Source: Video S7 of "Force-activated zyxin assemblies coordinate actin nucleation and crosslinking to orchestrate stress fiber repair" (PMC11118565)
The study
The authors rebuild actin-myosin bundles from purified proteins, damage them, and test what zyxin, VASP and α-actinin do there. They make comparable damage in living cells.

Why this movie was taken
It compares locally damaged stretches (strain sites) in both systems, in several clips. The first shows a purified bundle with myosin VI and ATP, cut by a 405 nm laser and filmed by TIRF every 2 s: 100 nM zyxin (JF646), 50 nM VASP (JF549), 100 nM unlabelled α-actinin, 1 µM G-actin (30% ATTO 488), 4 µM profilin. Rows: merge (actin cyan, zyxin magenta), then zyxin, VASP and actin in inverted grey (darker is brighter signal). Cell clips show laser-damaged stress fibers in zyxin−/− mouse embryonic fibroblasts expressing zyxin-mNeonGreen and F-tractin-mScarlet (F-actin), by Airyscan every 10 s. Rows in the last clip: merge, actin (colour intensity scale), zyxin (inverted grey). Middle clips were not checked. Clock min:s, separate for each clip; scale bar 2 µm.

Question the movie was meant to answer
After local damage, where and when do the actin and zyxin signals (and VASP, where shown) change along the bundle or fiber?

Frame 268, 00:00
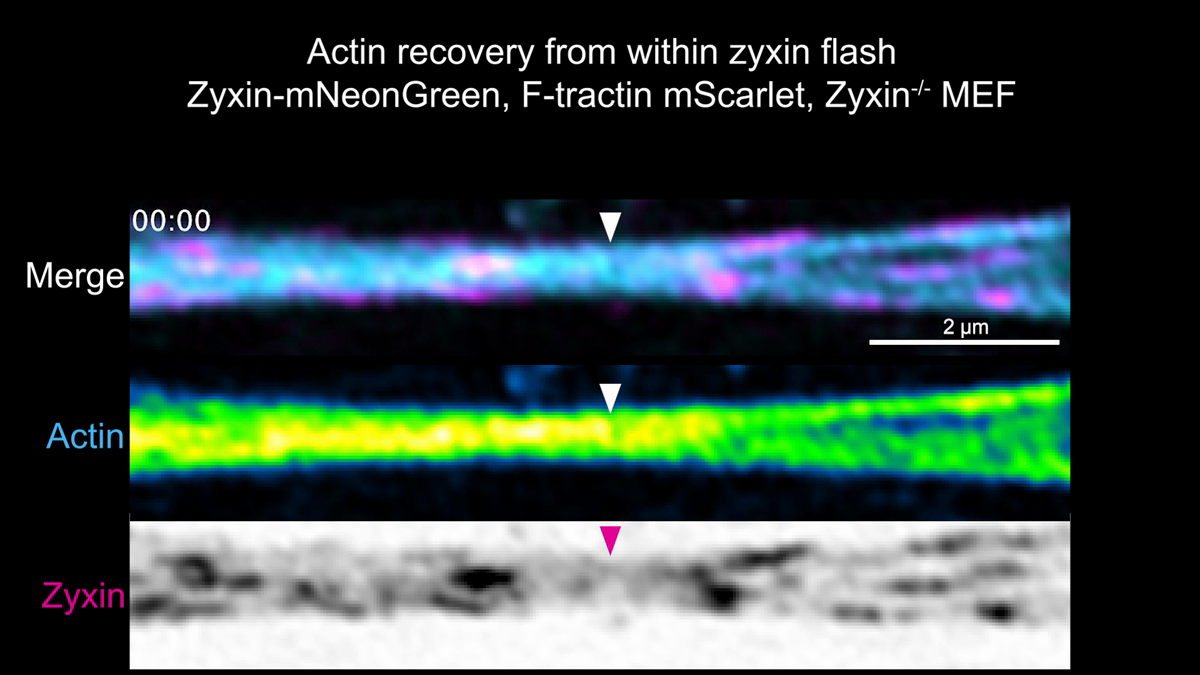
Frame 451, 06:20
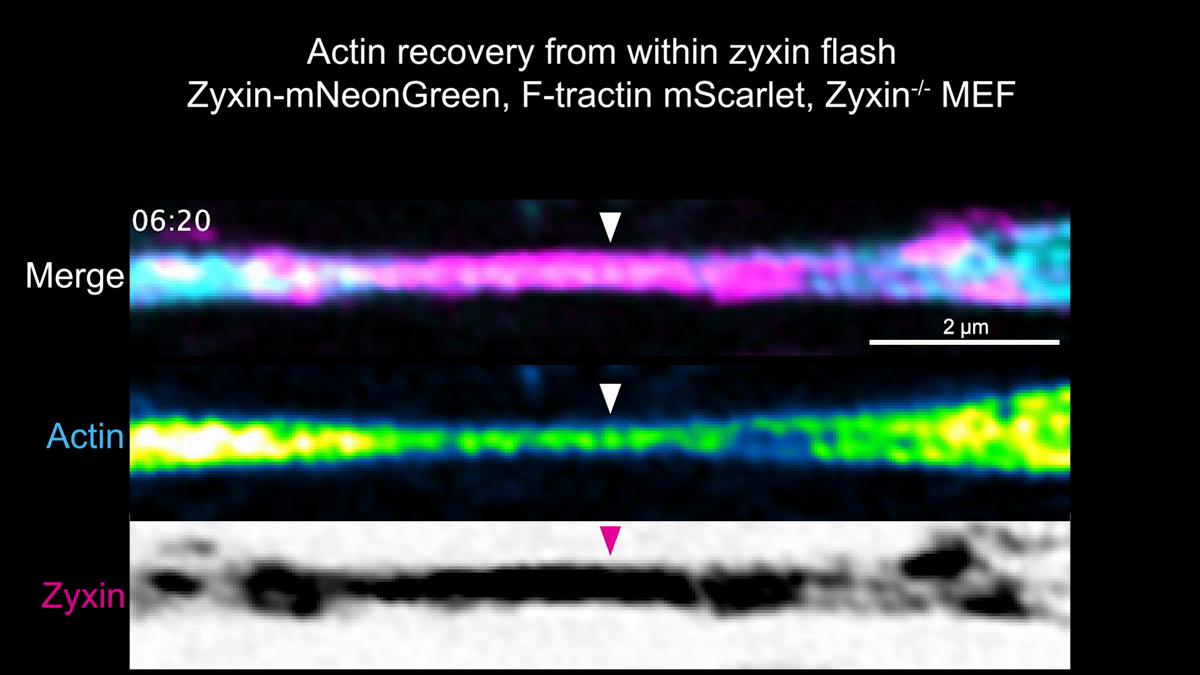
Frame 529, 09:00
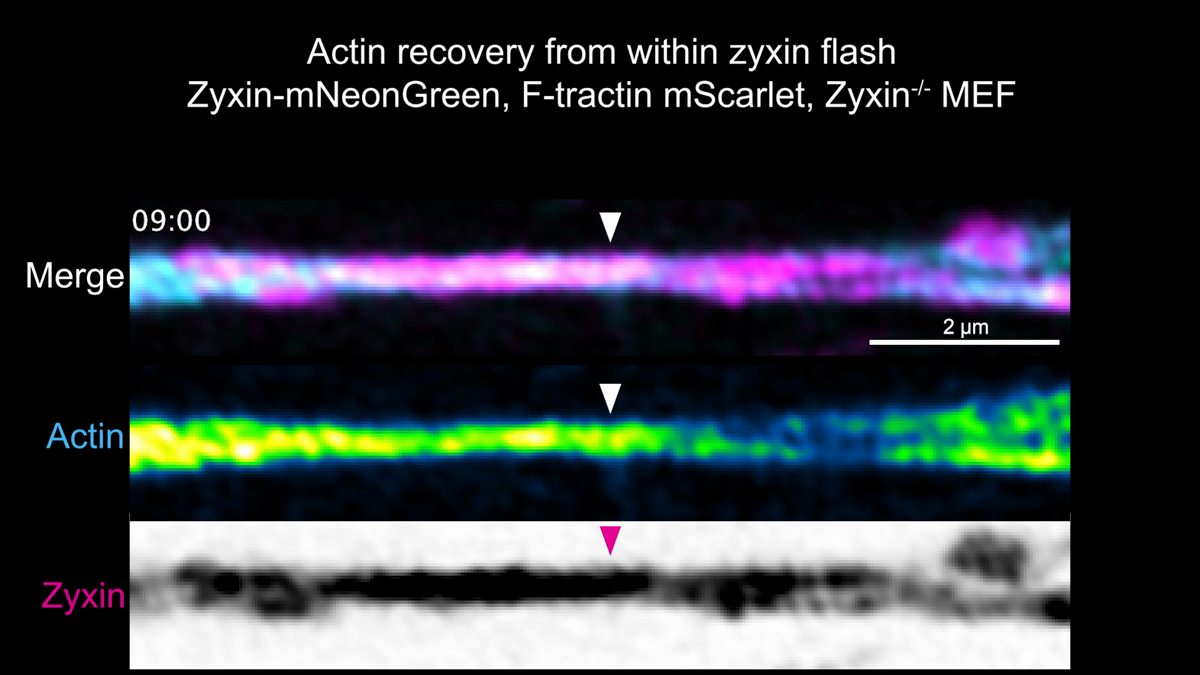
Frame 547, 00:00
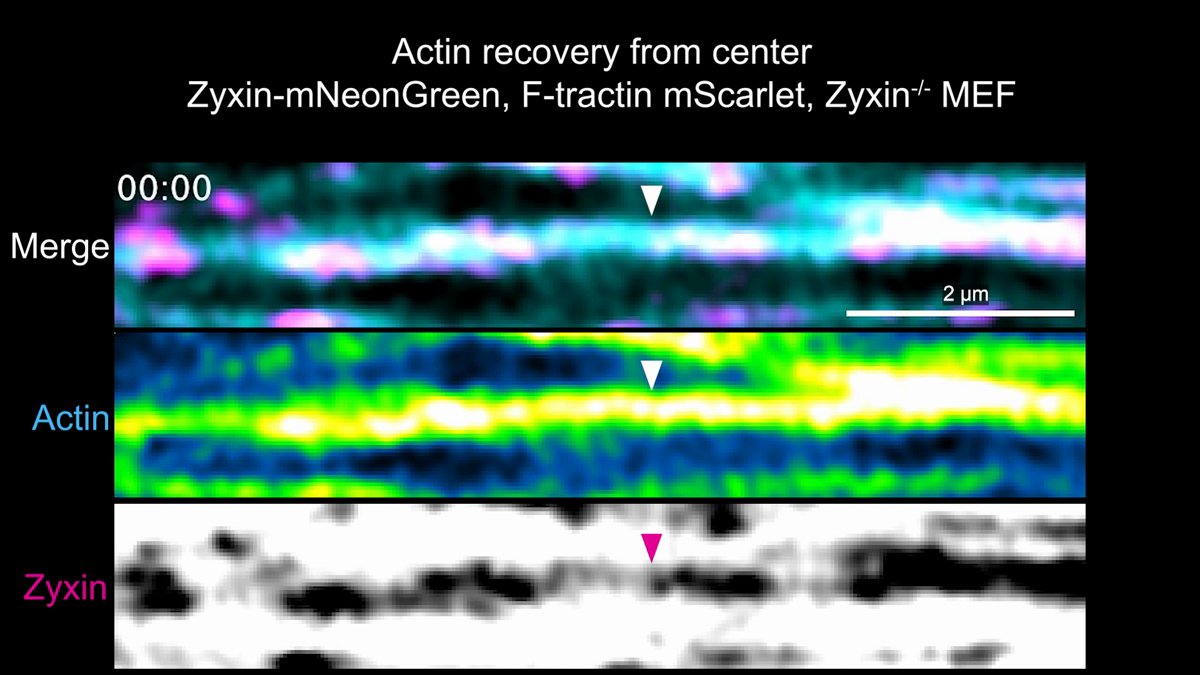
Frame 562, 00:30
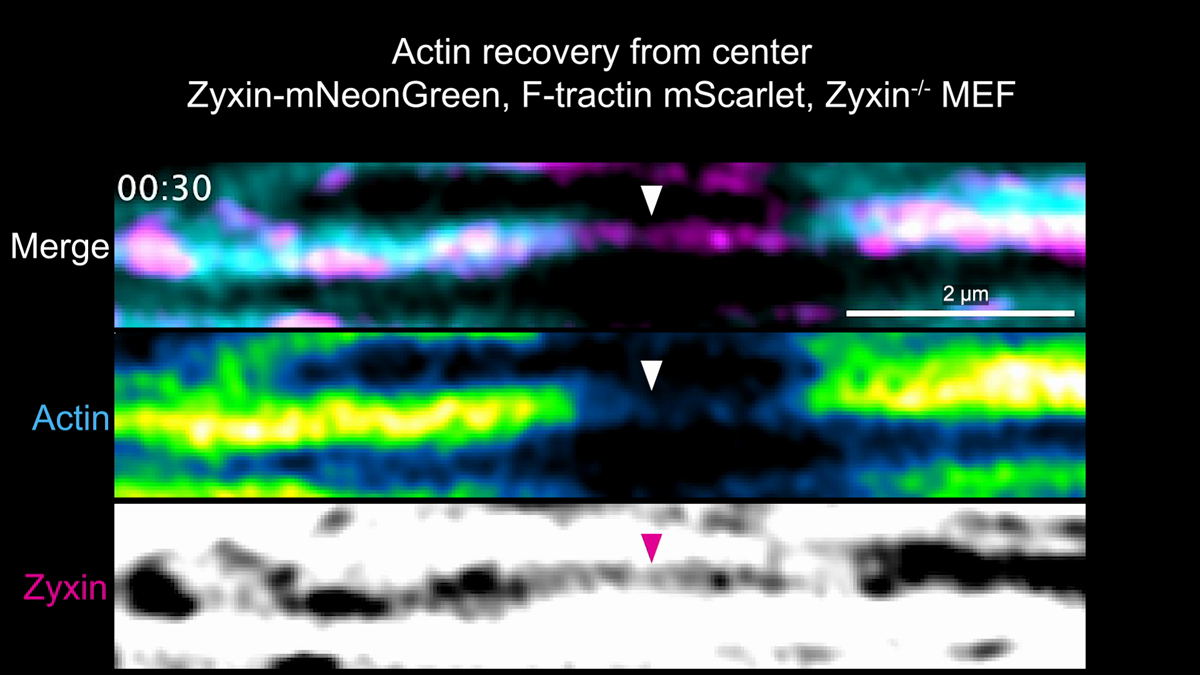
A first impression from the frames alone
Where actin regrows may follow how far the site stretched. Seen: the 'ends only' site opens least (about 2 µm at 00:40, lengthening modestly) and refills from its flanks by about 03:30, with zyxin starting to pale late. Sites that open to roughly 4-7.5 µm (first, second, third and 'even' fibers) regain actin partly or wholly inside the zyxin zone, and three of them keep dense zyxin to the end. The clip labels treat these as separate patterns. Inference: they may be one continuum. Modest stretch could leave flank barbed ends close enough to bridge the gap, whereas large stretch leaves sparse strained filaments on which zyxin-VASP must seed polymer. With one fiber per pattern, this is only a hypothesis.

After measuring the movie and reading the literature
No evidence that stretch sets where actin regrows
The one damaged cell fiber labelled as healing from its ends is the smallest of five wounds, but in that single fiber the middle gained actin at least as fast as the edges for 100 seconds, so these movies give no support for stretch deciding where actin regrows.

A locally damaged stress fiber thins and stretches, zyxin coats the thin stretch, and actin returns over minutes. The first reader proposed that short sites are bridged from their flanks while long ones must seed actin inside the zyxin zone. The decisive test, extension against path across many fibers, cannot be run: Video S7 shows one fiber per pattern. A second check, scoring the 'ends only' fiber in coordinates that follow its moving edges, was truncated in my output, so the result below uses fixed coordinates.

Size is as described, in 1 of 5 cell fibers. The 'ends only' site opens least, 1.55 to about 2.5 um at half depth, against 4.5-8.3 um elsewhere; its flanks part by only about 0.7 um.

The recovery pattern, in that one fiber, is not as described. For 100 s the middle gains actin at least as fast as the edges: fifths from left to right gain 0.45, 0.65, 0.64, 0.63 and 0.34 units/s. This holds in both strands, for three zone limits and after flank normalisation, and half-recovery takes 90-130 s everywhere. Simulated inward fronts give faster edge fifths; simulated broad filling resembles the data. The score does detect one-ended recovery in the fiber so labelled.

Against this reading: the dim region narrows quickly after 100 s, the right half gains more later, and margins fill more slowly than a uniform lift predicts. Outward flank motion lowers early edge gains, and the paper's 10/80/10 split does not distinguish the simulations. Some true end growth remains possible. That the label reflects a tapered gap in a stepped colour scale is inference.

The stretch rule has other problems. The larger sites are not sorted by extension, and relative widening is similar in four clips, so initial gap width is confounded with stretch. The one measured purified bundle, with a gap of about 1.8 um, refills from its core. Late zyxin paling also occurs at larger sites.

The source paper reports one clear both-ends case among about 38 sites. Paths were sorted by eye on histogram-matched movies, center and end rates compared only in stable-length center-type sites, and length not related to path in what I read. The nearest other paper opened, PMC3749209, measures lengthening (mostly 2-5 um) and whole-site recovery, not position. The 2010 zyxin repair paper could not be opened. A continuum of paths stays possible but is untested.

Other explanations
1. Extension sets the path, short gaps being bridged from flank barbed ends (the first reader's idea): about 10%. For: the smallest of 5 sites carries the label. Against: n=1; core rises as fast as the edges; 1 of 1 measured purified gap, about 1.8 um, refills from its core, though purified and cell sites are not directly comparable.
2. True growth from the ends in this fiber, unrelated to length: about 20%. For: authors' label, late narrowing and right-sided gain, weak margin filling relative to uniform lift, early edge gains possibly lowered by flank motion. Against: early fifths and simulated fronts. VASP was not imaged in cells.
3. Partial bleaching plus mild damage, with F-tractin exchange or flank sliding supplying much of the return: about 25% as a contributor, compatible with the others. For: least flank retraction and complete recovery. Against: strong zyxin recruitment shows real strain. Untested.
4. Bleach correction by histogram matching: both flanks jump about 34 units at damage (51 to 87, 119 to 154). Affects rates; left-flank normalisation does not reorder core and ends.

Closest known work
PMC11118565 (source, opened) is nearest: same fibers, labels and counts. Left as new: only my measurement that the both-ends example gains actin in its core as fast as at its edges early on, in one fiber.
PMC3749209 (opened at passages): strain-site lengthening tracked by flank marks, most extending 2-5 um in under a minute; actin recovery slope over the whole site. No position of first return and no relation to extension in the passages read.
PMC5477492 (opened at passages): zyxin-dependent elastic recovery after optogenetic RhoA; no path against extension in the passages read.
PMC3711034 (abstract only): AFM damage and LIM recruitment.
PMC2954498 (2010 zyxin repair paper): not in the open collection, unread; may hold relevant extension data.

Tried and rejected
Fixed-width band on a zyxin-derived axis missed the sloping center+one end fiber; replaced by fixed-row means. Flank tracking fails across the damage frame in 'center'. Zyxin half-maximum width unstable in some clips. Pure uniform lift rejected as an exact description. The 10/80/10 split rejected as a discriminator. The moving-coordinate 'ends' result was truncated and is not used. Six literature searches found no paper relating extension to recovery path.

